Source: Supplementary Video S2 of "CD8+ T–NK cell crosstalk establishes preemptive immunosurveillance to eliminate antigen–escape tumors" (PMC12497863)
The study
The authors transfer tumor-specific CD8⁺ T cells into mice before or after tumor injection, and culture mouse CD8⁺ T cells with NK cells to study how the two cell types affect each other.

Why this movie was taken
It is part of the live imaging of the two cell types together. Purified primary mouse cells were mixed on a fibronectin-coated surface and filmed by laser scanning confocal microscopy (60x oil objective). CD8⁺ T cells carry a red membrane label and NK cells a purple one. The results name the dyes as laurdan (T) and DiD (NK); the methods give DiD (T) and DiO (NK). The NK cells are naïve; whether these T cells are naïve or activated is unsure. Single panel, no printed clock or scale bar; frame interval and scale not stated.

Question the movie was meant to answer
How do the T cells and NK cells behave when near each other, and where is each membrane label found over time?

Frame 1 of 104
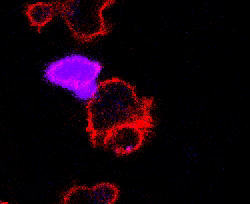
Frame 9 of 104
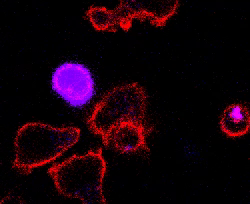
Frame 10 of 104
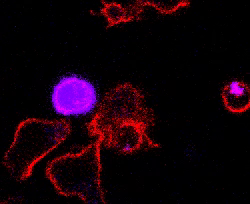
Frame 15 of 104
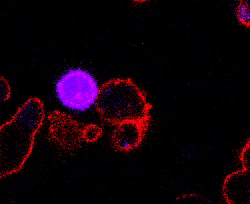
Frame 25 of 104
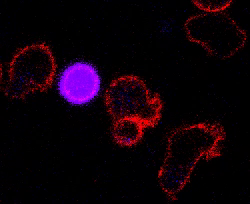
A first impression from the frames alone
The NK cell's T-label ring lies inside the NK-label edge and crosses the protrusion's base, so it may be an internal membrane. Seen: in frames 1-9 the T-label arc closes around the NK body and runs across the neck of the protrusion instead of following its outline. After rounding (frames 10-34) the ring still sits inward of the NK-label edge all round. A coat of acquired T-cell membrane on the plasma membrane should follow the protrusion unless a diffusion barrier excludes it. Inference: the ring may be perinuclear or cortical internal membrane (nuclear envelope, ER, endosomes) stained by dye, or the protrusion may be a bleb poor in the labelled lipid. Glare from the saturated NK channel could exaggerate the inset after rounding, but it explains the crossing less well. An internal ring would weaken surface trogocytosis as the explanation and favour dye uptake.

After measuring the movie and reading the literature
T-cell dye ring looks internal in NK cell
In one natural killer cell, the red label meant for T cells forms a ring that skips a blunt bulge and sits inside the cell edge, which fits stained internal membrane better than a coat of T-cell membrane on the surface, although no marker was imaged to prove it.

No nuclear, ER or surface marker, z-stack, unsaturated exposure or single-label control exists for this movie, so where the ring lies is inferred, in one cell.

A lymphocyte coated with another cell's membrane should carry that label around its whole outline, protrusions included. This NK cell does not. After removing the red that belongs to the purple display colour, its T-cell label forms a closed ring around an oval dark core and crosses the neck of the blunt protrusion in 9 of 9 frames. On the protrusion side the ring lies 7-14.5 px inside the edge, against 4.5-5.5 px elsewhere (80 of 81 rays; images). The protrusion retracts by frame 10; the ring is then round and about 5 px inside the NK-label edge. The observation is confirmed.

The later inset is weak evidence. The NK channel is clipped across the cell, and blur plus clipping of a surface ring gives such an inset. Two further results favour an internal ring. In frames 4-7 the core is indented toward the protrusion with a bright T-label cluster in the indentation, as a nucleus with nearby endomembranes would look (inference). And of 218 strong T-membrane peaks beside the NK cell, 16 lie at ring depth, no more than the ring's own bright spots would give.

Some measurements went the other way. Ring and touching T membrane are resolved in 111 contact rays but not in 72, whereas T-T junctions show one band in 25 of 30; looser NK-T contact could also produce that difference. In frames 17-18 the contact is ambiguous. Bleed-through is disfavoured, not excluded: a second clipped NK cell has T 5.6 against 39 with a halo only about twofold dimmer, and halo and ring later move oppositely, but the unsaturated flanks could not decide. The ring occurs in 1 of 2 NK cells here; Video 1 shows no neck-crossing ring.

I commit to internal membrane carrying T-label dye in this cell, about 55%. The route is untested: the ring is there from frame 1, and internal location does not separate dye uptake from trogocytosis followed by internalisation. The first reader's internal reading is partly supported; 'favours dye uptake' is not shown.

Figure 5C shows an inset ring and reads it as membrane transfer; the text read does not discuss an internal location. Dye passing between cells and laurdan-like staining of internal membranes are known. What is left is a caution about counting magenta pixels as surface exchange.

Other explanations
R1 (about 15%): label on the NK plasma membrane, with glare making the inset and the protrusion being a bleb poor in label or behind a diffusion barrier. For: model gives about 5 px; 72 of 183 contact rays unresolved. Against: neck crossing in 9 of 9 frames, indentation and cluster, 16 of 218 neighbour peaks at ring depth.
R2 (about 12%): the protrusion is in another plane, or is a separate fragment over or under the body, visible because blue is clipped. For: single plane, clipped channel. Against: continuous with the body and retracts into it by frame 10; does not explain the contact gap. Needs a z-stack.
R3 (about 10%): bleed-through of bright NK dye, red showing the unsaturated NK-dye pattern. For: at unsaturated B 100-220 the two NK cells differ by only about 3-4 T units, so the direct test does not exclude it. Against: ring T 39 versus 5.6 in the second NK cell at B above 245 (about 7-fold) while its halo is only 1.4-2.3-fold dimmer; late in the movie halo rises (17 to 44) while ring T falls (49 to 19), though focus may contribute. Needs a single-label control.
R4 (about 5%): a T-label-bearing cell or large fragment inside the NK cell. For: ring close in size to small T cells (about 31 against 28 px, read). Against: ring changes shape with the host; no entry or second nucleus seen.
R5 (about 3%): double-labelled or dying cell with generalised staining. For: clipped blue even over the core. Viability not imaged.

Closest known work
Nearest opened: PMC12497863 (source). Same: T-label ring inset in an NK cell (Fig 5C). Differs: read as membrane transfer. Left as new here: the ring bypasses the protrusion, and neighbouring T membranes stay outside it, in 1 cell.
PMC2806835 (opened by passages): trogocytosis moves donor plasma-membrane proteins and lipophilic probes to T and B cells, not donor organelle proteins; does not place acquired dye inside the recipient.
PMC9145773 (passages): NK cells gain CXCR4/CCR5 at the surface from a T-cell line; protein, no dye ring.
PMC10353338 (passages): DiI appears to move from labelled to unlabelled cells; not lymphocytes, no internal ring.
PMC5473435 (passages): laurdan-type probes also report intracellular membranes and laurdan staining rises over 60 min; direct labelling.
PMC4707542 (passages): a laurdan-like probe stains plasma, intracellular and nuclear membranes; HeLa, direct labelling.
Not opened, abstracts only: PMC4175751 (DiO transfer in co-culture); PMC3824662 (killer cells inside tumour cells).

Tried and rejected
1. Round-cell inset as proof of an internal ring: rejected; blur plus clipping gives the same.
2. Matched-intensity bleed-through test: not decisive, T near zero on unsaturated flanks in both cells; halo ratio and time course used instead.
3. First ruler (4 px minimum separation) and aligned contact profile: both selected rays near the edge. Replaced by an unselected peak search with neighbour-free rays as control. It went in favour (16 of 218), but the per-ray resolution was mixed (111 resolved, 72 not).
4. Video 1 ring inset: only frames 87, 93 and 102 look clean.
5. Micrometre conversion: not given; no scale for this movie.
6. Supplementary Figure S4: not displayable.

